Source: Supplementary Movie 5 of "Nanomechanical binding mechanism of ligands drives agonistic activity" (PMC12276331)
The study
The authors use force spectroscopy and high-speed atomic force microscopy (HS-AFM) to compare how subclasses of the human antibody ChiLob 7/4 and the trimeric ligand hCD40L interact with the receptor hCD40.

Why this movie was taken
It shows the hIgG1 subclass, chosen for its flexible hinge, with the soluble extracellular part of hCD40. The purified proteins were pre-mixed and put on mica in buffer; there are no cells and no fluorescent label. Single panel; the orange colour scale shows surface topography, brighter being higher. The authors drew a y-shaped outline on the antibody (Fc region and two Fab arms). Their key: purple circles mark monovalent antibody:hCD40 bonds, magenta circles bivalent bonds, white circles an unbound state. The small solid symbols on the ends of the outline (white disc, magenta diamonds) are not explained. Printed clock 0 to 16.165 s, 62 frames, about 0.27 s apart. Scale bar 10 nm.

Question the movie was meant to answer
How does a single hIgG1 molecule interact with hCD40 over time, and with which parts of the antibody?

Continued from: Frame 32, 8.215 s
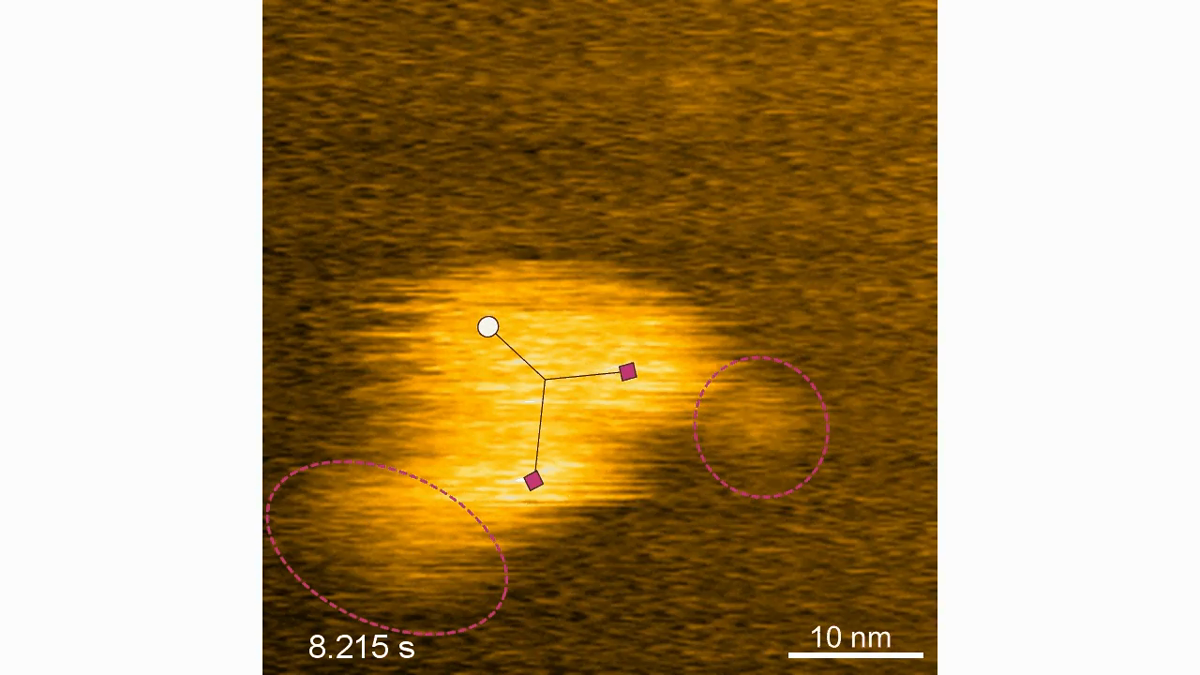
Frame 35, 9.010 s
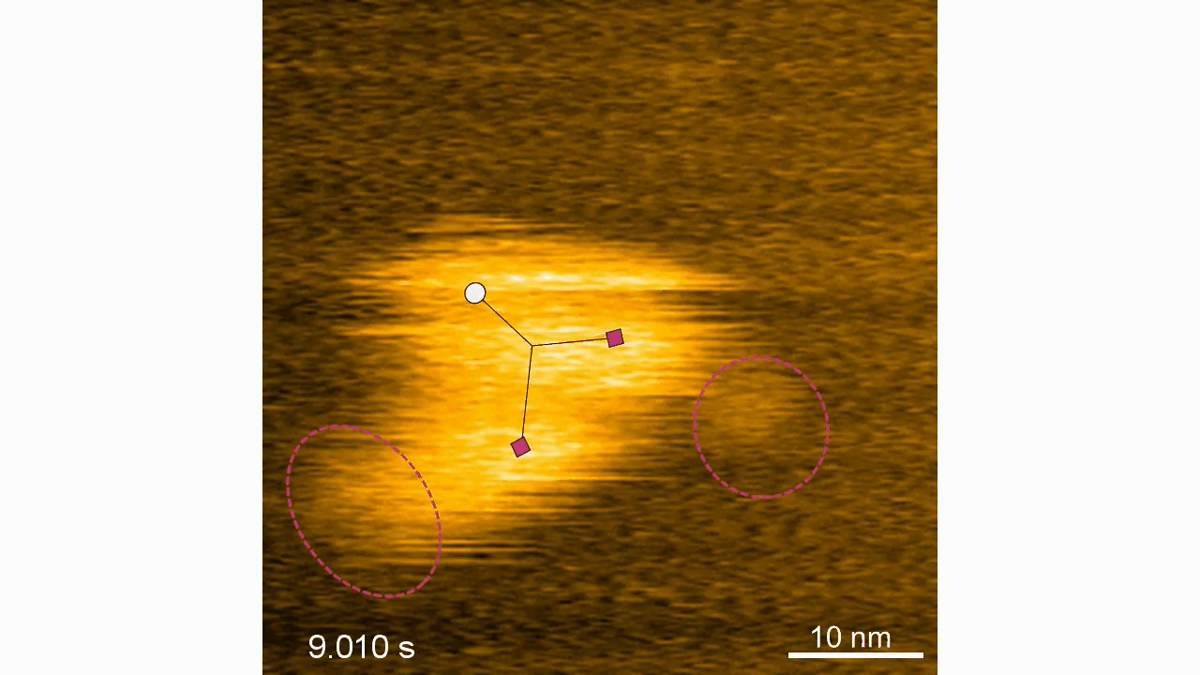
Both Fabs probably still hold hCD40, and neither clearly follows the antibody differently from the other. The antibody shifts by about 2 nm toward its Fc side over three scans; the faint spot on the mica moves 1 to 2 nm in a similar direction, so most of this is probably sample movement. The lower lobe stays within about 0.4 nm of its place relative to the antibody, and its apparent 3 nm move at 8.745 s is only a redrawn circle.

At 9.010 s a streaky, tall band crosses the Fc end, which suggests that this part was moving, or being pushed by the tip, as it was scanned. In that disturbed scan the fainter hCD40 lies about 0.7 nm off its usual place, but its saddle to the Fab remains well above bare mica, so this is not evidence of a stretched or failing bond. The outline keeps its angles, so the hinge shows no bending.

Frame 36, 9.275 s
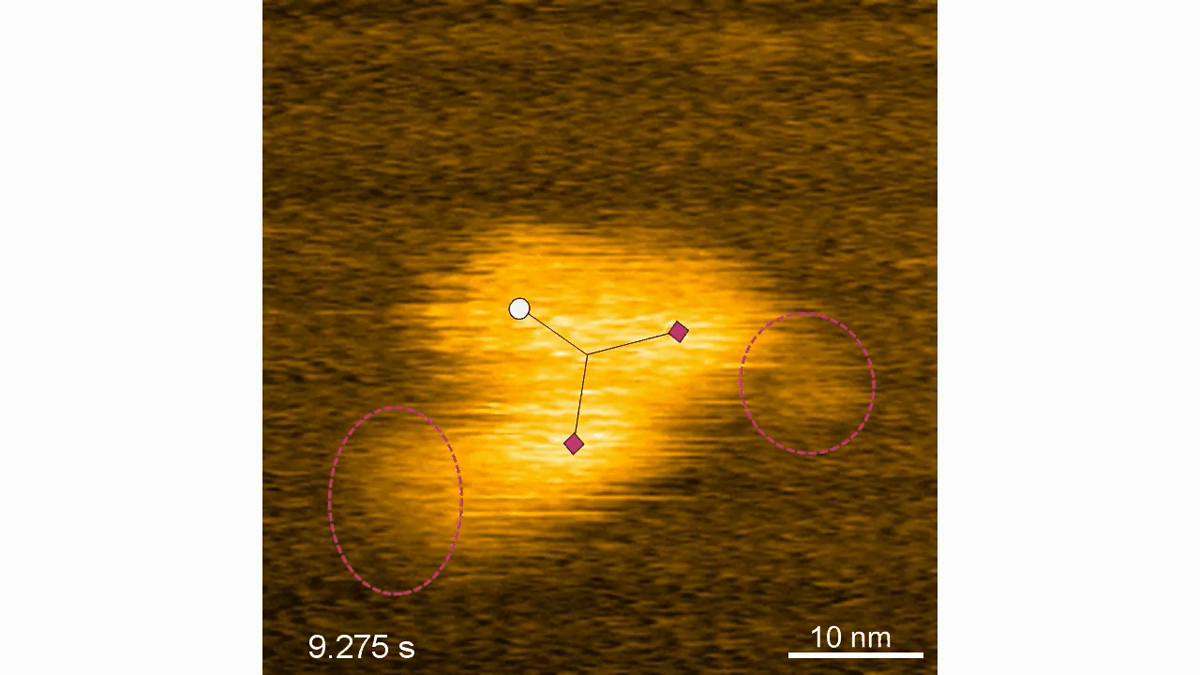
Both Fabs probably still hold hCD40 as the sample shifts again beneath the tip. The antibody and both hCD40 patches move about 4 nm the same way, and the faint mica spot moves at least as far, so this is not a receptor catching up with its arm. The disturbance at the Fc end seen in the last scan is gone.

The fainter hCD40 returns by about 1 nm to its usual place, and the saddle between it and its Fab is as high as the patch, so the two look joined in this scan. That is what a bond would look like, although tip broadening can also bridge close neighbours. The lower lobe stays where it was on its Fab, despite an outward-shifted circle. The outline opens the Fab–Fab angle by about 10°, but the antibody's own shape does not turn or splay measurably, so hinge flexing is not demonstrated.

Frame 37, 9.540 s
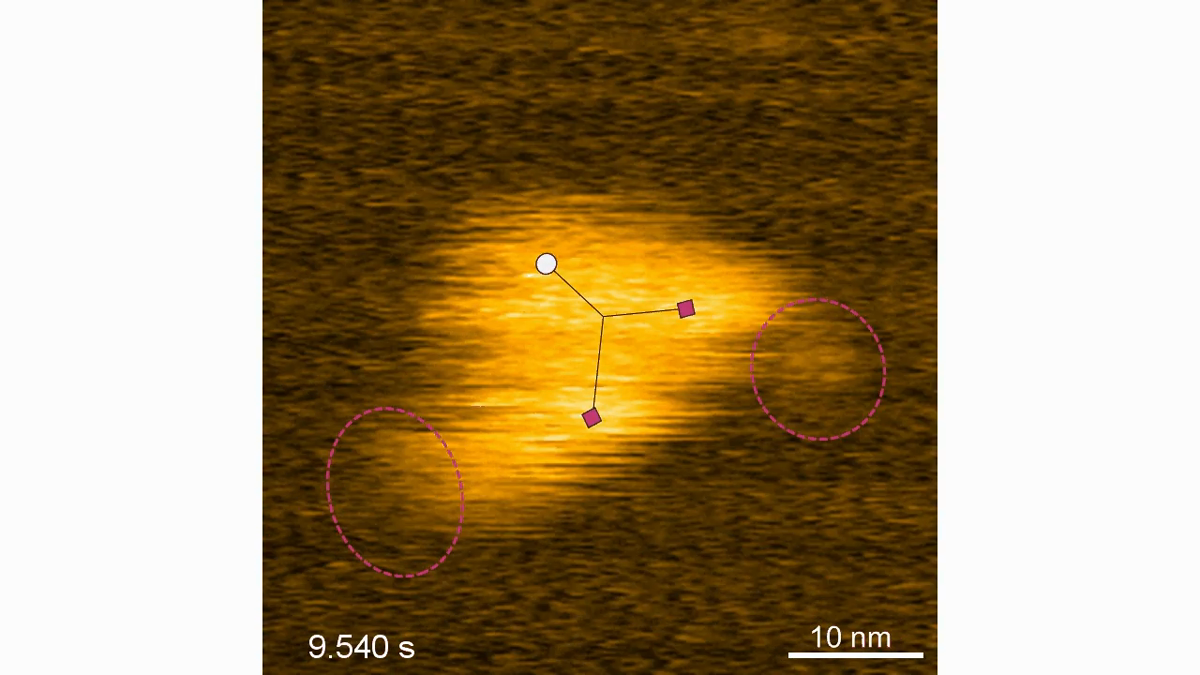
Both Fabs probably still hold hCD40, and the complex is essentially unchanged. The antibody and both patches shift about 2 nm together, part of it shared by the faint mica spot. The lobe beside the lower Fab moves with the antibody: it stays at the same distance from it, while the authors' circle is left well outside and mostly over bare mica. There is therefore no stretched or trailing attachment here.

The fainter hCD40 is also in its usual place, with a slightly lower saddle to its Fab than in the last scan. The outline returns to its earlier angles, but because the antibody's shape did not open before, this is more likely re-placement of the drawing than a hinge closing.

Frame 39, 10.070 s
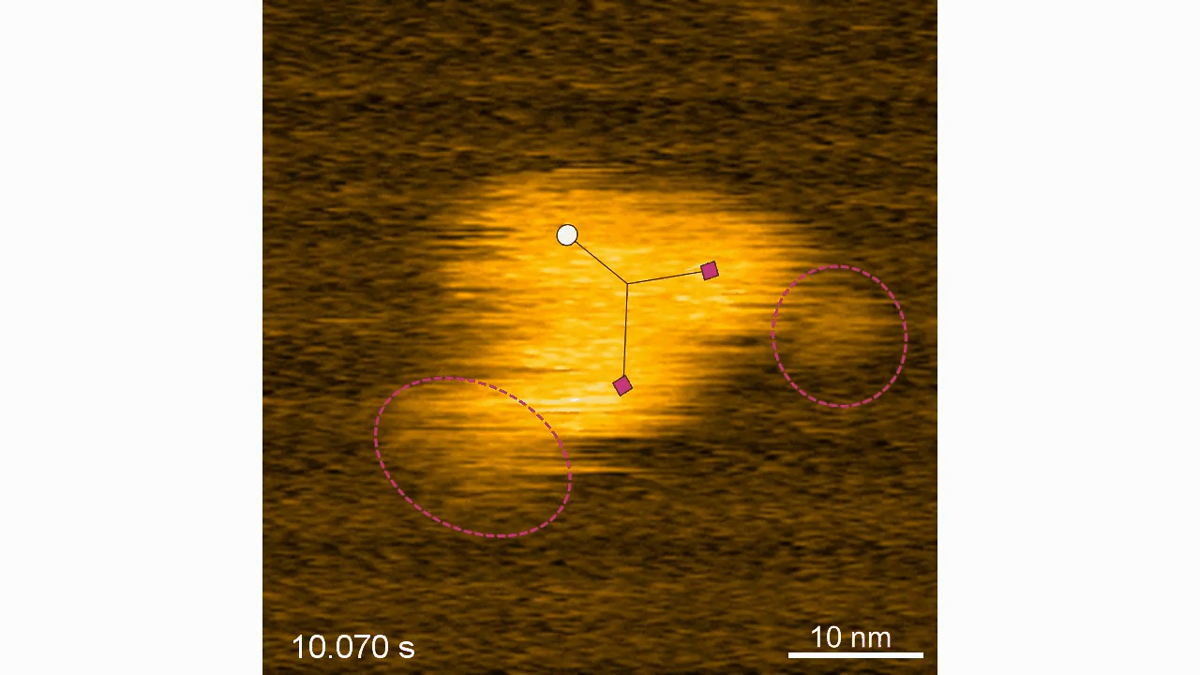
Both Fabs probably keep hold of hCD40, and the lower lobe does not rebound: it stays within about 0.2 nm of its place relative to the antibody through both scans, while the circle around it is moved by several nanometres back over the lobe. What does vary is height. At 9.805 s the lower Fab's tip is again among the tallest parts of the complex, and at 10.070 s it and the lobe are somewhat lower, consistent with a Fab and its hCD40 rocking slightly on the mica or with changing tip force.

The antibody creeps by about 1 nm per scan, largely in the same direction as the faint mica spot, so it is mostly sample drift. The fainter hCD40 stays with it to within about half a nanometre. Since the unattached mica spot keeps its distance almost as well, this is not evidence for the bond. The outline turns about 10° and half returns; the antibody's shape does not.

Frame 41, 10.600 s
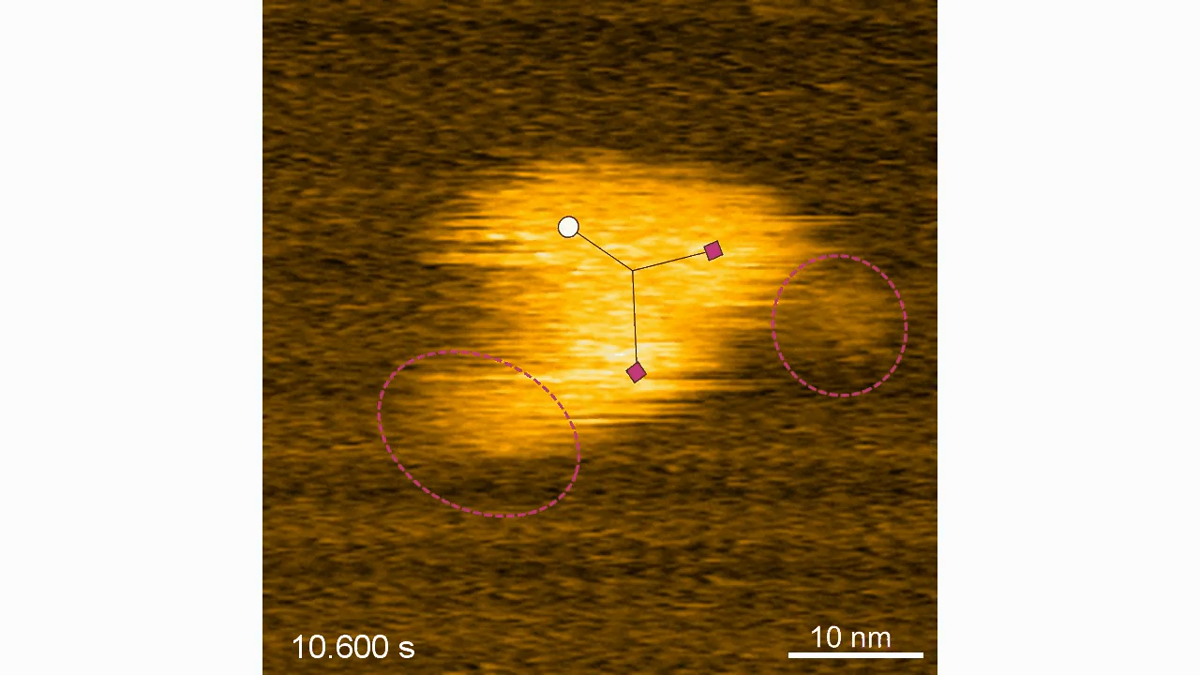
Both Fabs probably still hold hCD40, and the lower Fab's tip rises again. At 10.335 s it is the tallest part of the complex and by 10.600 s it is slightly lower, repeating the ups and downs seen at 5.830–6.095 and 9.805 s. The Fab may be rocking off the mica, or hCD40 may move beneath or against it, but a change in tip force is as likely. The lobe of its hCD40 does not shrink as the tip rises: it keeps its height and place, and the empty part of the circle is marking drawn beyond it.

The outline turns 9° and then back 3–4°, but the antibody's own shape turns by about 4° at most, so rocking of the whole molecule is not clearly shown and hinge bending not at all. Antibody and patches creep about 1 nm per scan, roughly toward the Fc side, with the mica spot moving the same way. The fainter bond remains inferred.

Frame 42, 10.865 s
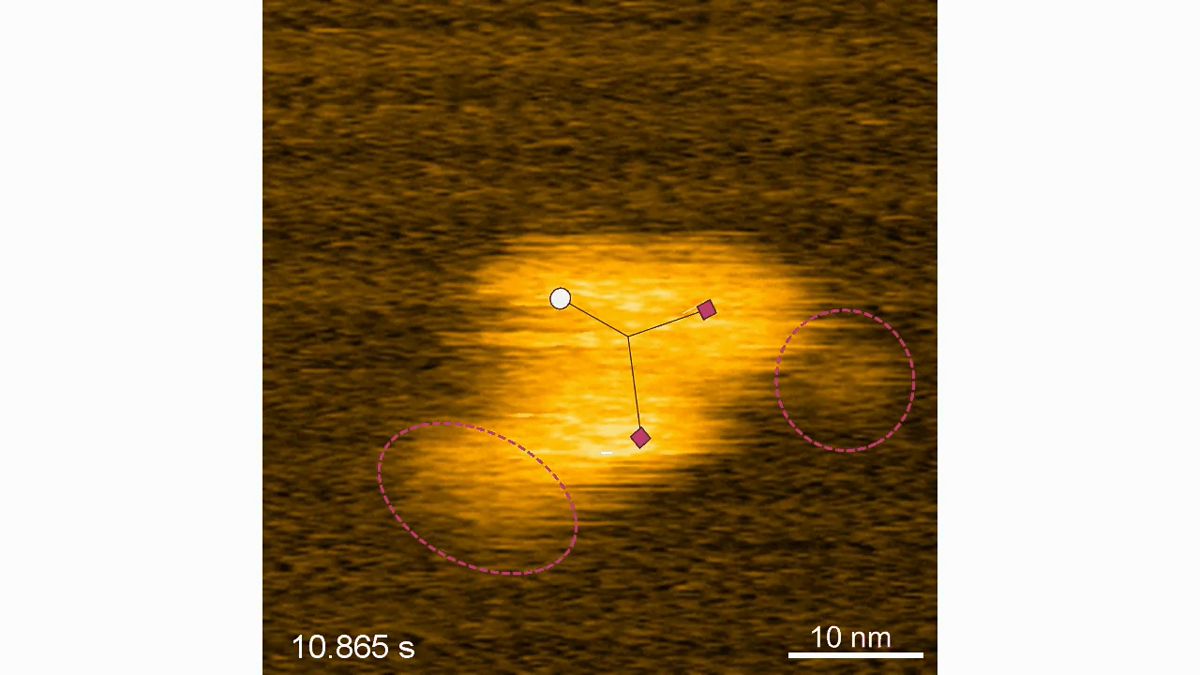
Both Fabs probably still hold hCD40 as the sample makes another large jump under the tip. The antibody, both patches and the faint spot on the open mica all move nearly 5 nm the same way, so the complex has not slipped over the surface and the step carries no evidence for either bond.

The lower Fab's tip remains among the tallest parts of the complex. The lobe of its hCD40 is slightly higher but in the same place, still merged with the Fab. The fainter patch also keeps its place beside its Fab and is a little weaker against the mica, within its usual scatter. The outline turns about 5° with its arms together, the antibody's shape slightly the other way, so no real rotation or hinge bending is shown.

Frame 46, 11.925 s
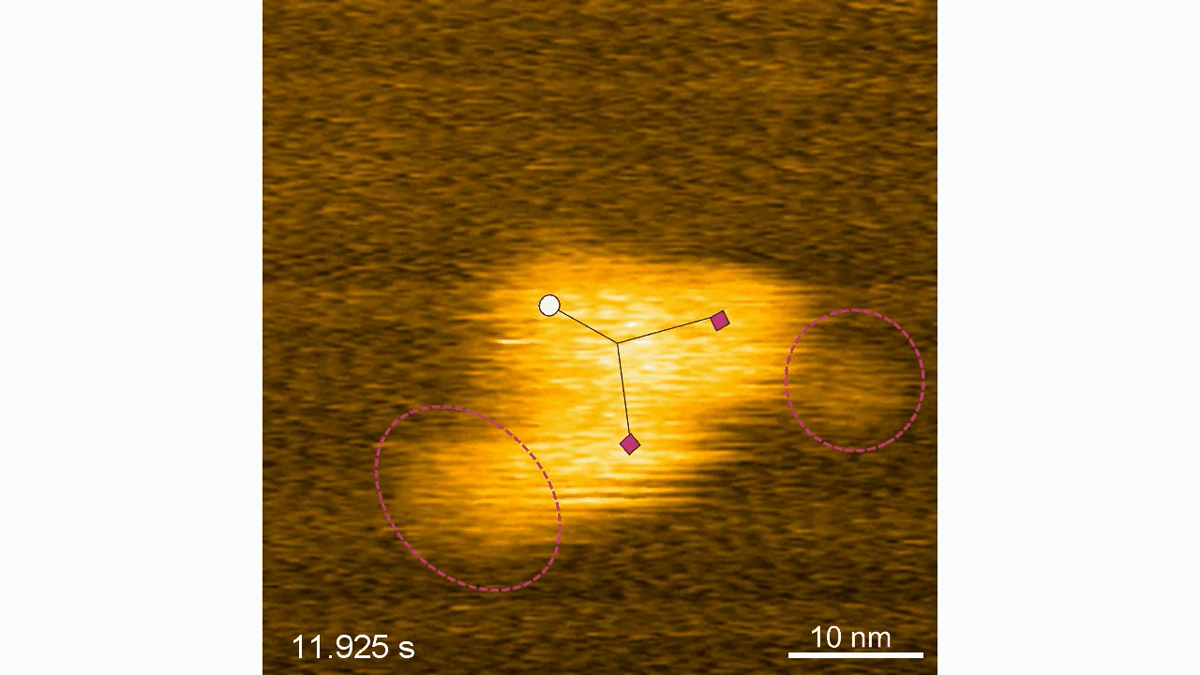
Both Fabs probably keep hold of hCD40 while the complex stays nearly in place and keeps its shape. From 11.130 s the arm beside the fainter hCD40 is drawn about 1.5 nm longer, but the Fab itself reaches no farther than before, so this is a change of outline and not a Fab laying down flatter. The fainter patch stays where it was, within about 0.2 nm relative to the antibody.

The lower Fab's tip and the hinge region trade places as the tallest part, with the hinge somewhat taller by 11.395–11.925 s. The molecule may be rocking gently on the mica, though differences this small could come from the tip. The lower lobe is steady in place and height and stays merged with its Fab. The outline's turns of several degrees are not matched by the antibody's shape, so neither whole-molecule rotation nor hinge bending is shown.

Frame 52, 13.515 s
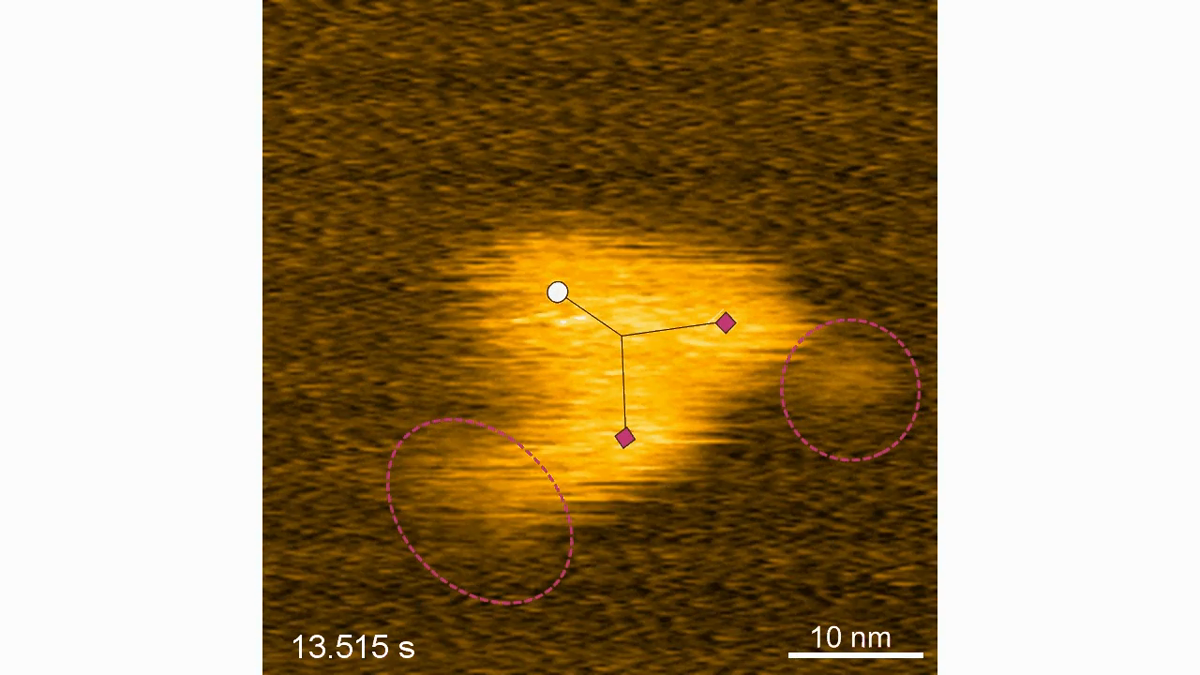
Both Fabs probably still hold hCD40 in a quiet stretch that ends with the lower lobe fading. The complex creeps by a little over 1 nm together with the mica spot, so it is drifting with the sample. The outline's single 5° turn at 12.190 s is not seen in the antibody's shape, and the hinge shows no adjustment.

The lower Fab's tip fluctuates slightly and is tallest at 13.250 s. At 13.515 s it subsides and its lobe loses about a fifth of its height signal, joined to the Fab only by a low, streaky slope. This hCD40 has probably become flatter or more mobile, or was pressed by the tip; similar dips recovered within a scan at 6.890 and 7.685 s, so it does not show release. The images also become grainier from about 12.985 s, and the saddle to the fainter hCD40 dips lower from 12.720 s though never to bare mica, so changing imaging conditions may contribute.

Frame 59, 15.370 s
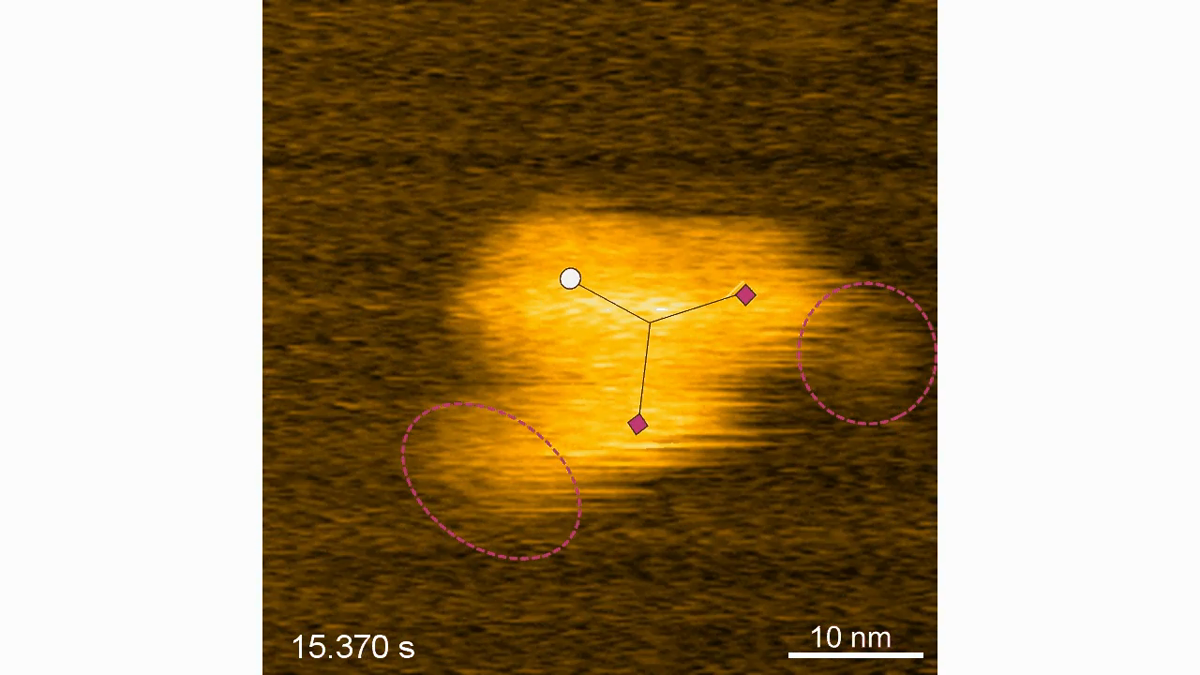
Both Fabs probably still hold hCD40 through the least stable stretch so far, followed by an abrupt recovery. The lobe beside the lower Fab is weakest at 13.780 s, returns by 14.045 s, fades again at 14.575–14.840 s and is restored at 15.105 s. Through these dips it keeps its place and stays joined to the Fab, so this is flattening or extra mobility, not release. The whole complex looks lower and narrower in the weak scans.

At 15.105 s the antibody suddenly looks taller, its Fc end reaches about 2.5 nm farther out and its edge becomes smooth. Fc may have settled on the mica and stopped moving between scan lines. But the background grain, which had been rising, drops in that same scan and the other parts gain height too, so a change at the tip or in tracking is at least as likely.

The outline opens the Fab–Fab angle from about 95° to 113° at 13.780 s, mostly held afterwards, but the arms in the topography do not splay with it, so a hinge opening is not demonstrated. The fainter hCD40 stays beside its Fab within about 1 nm.

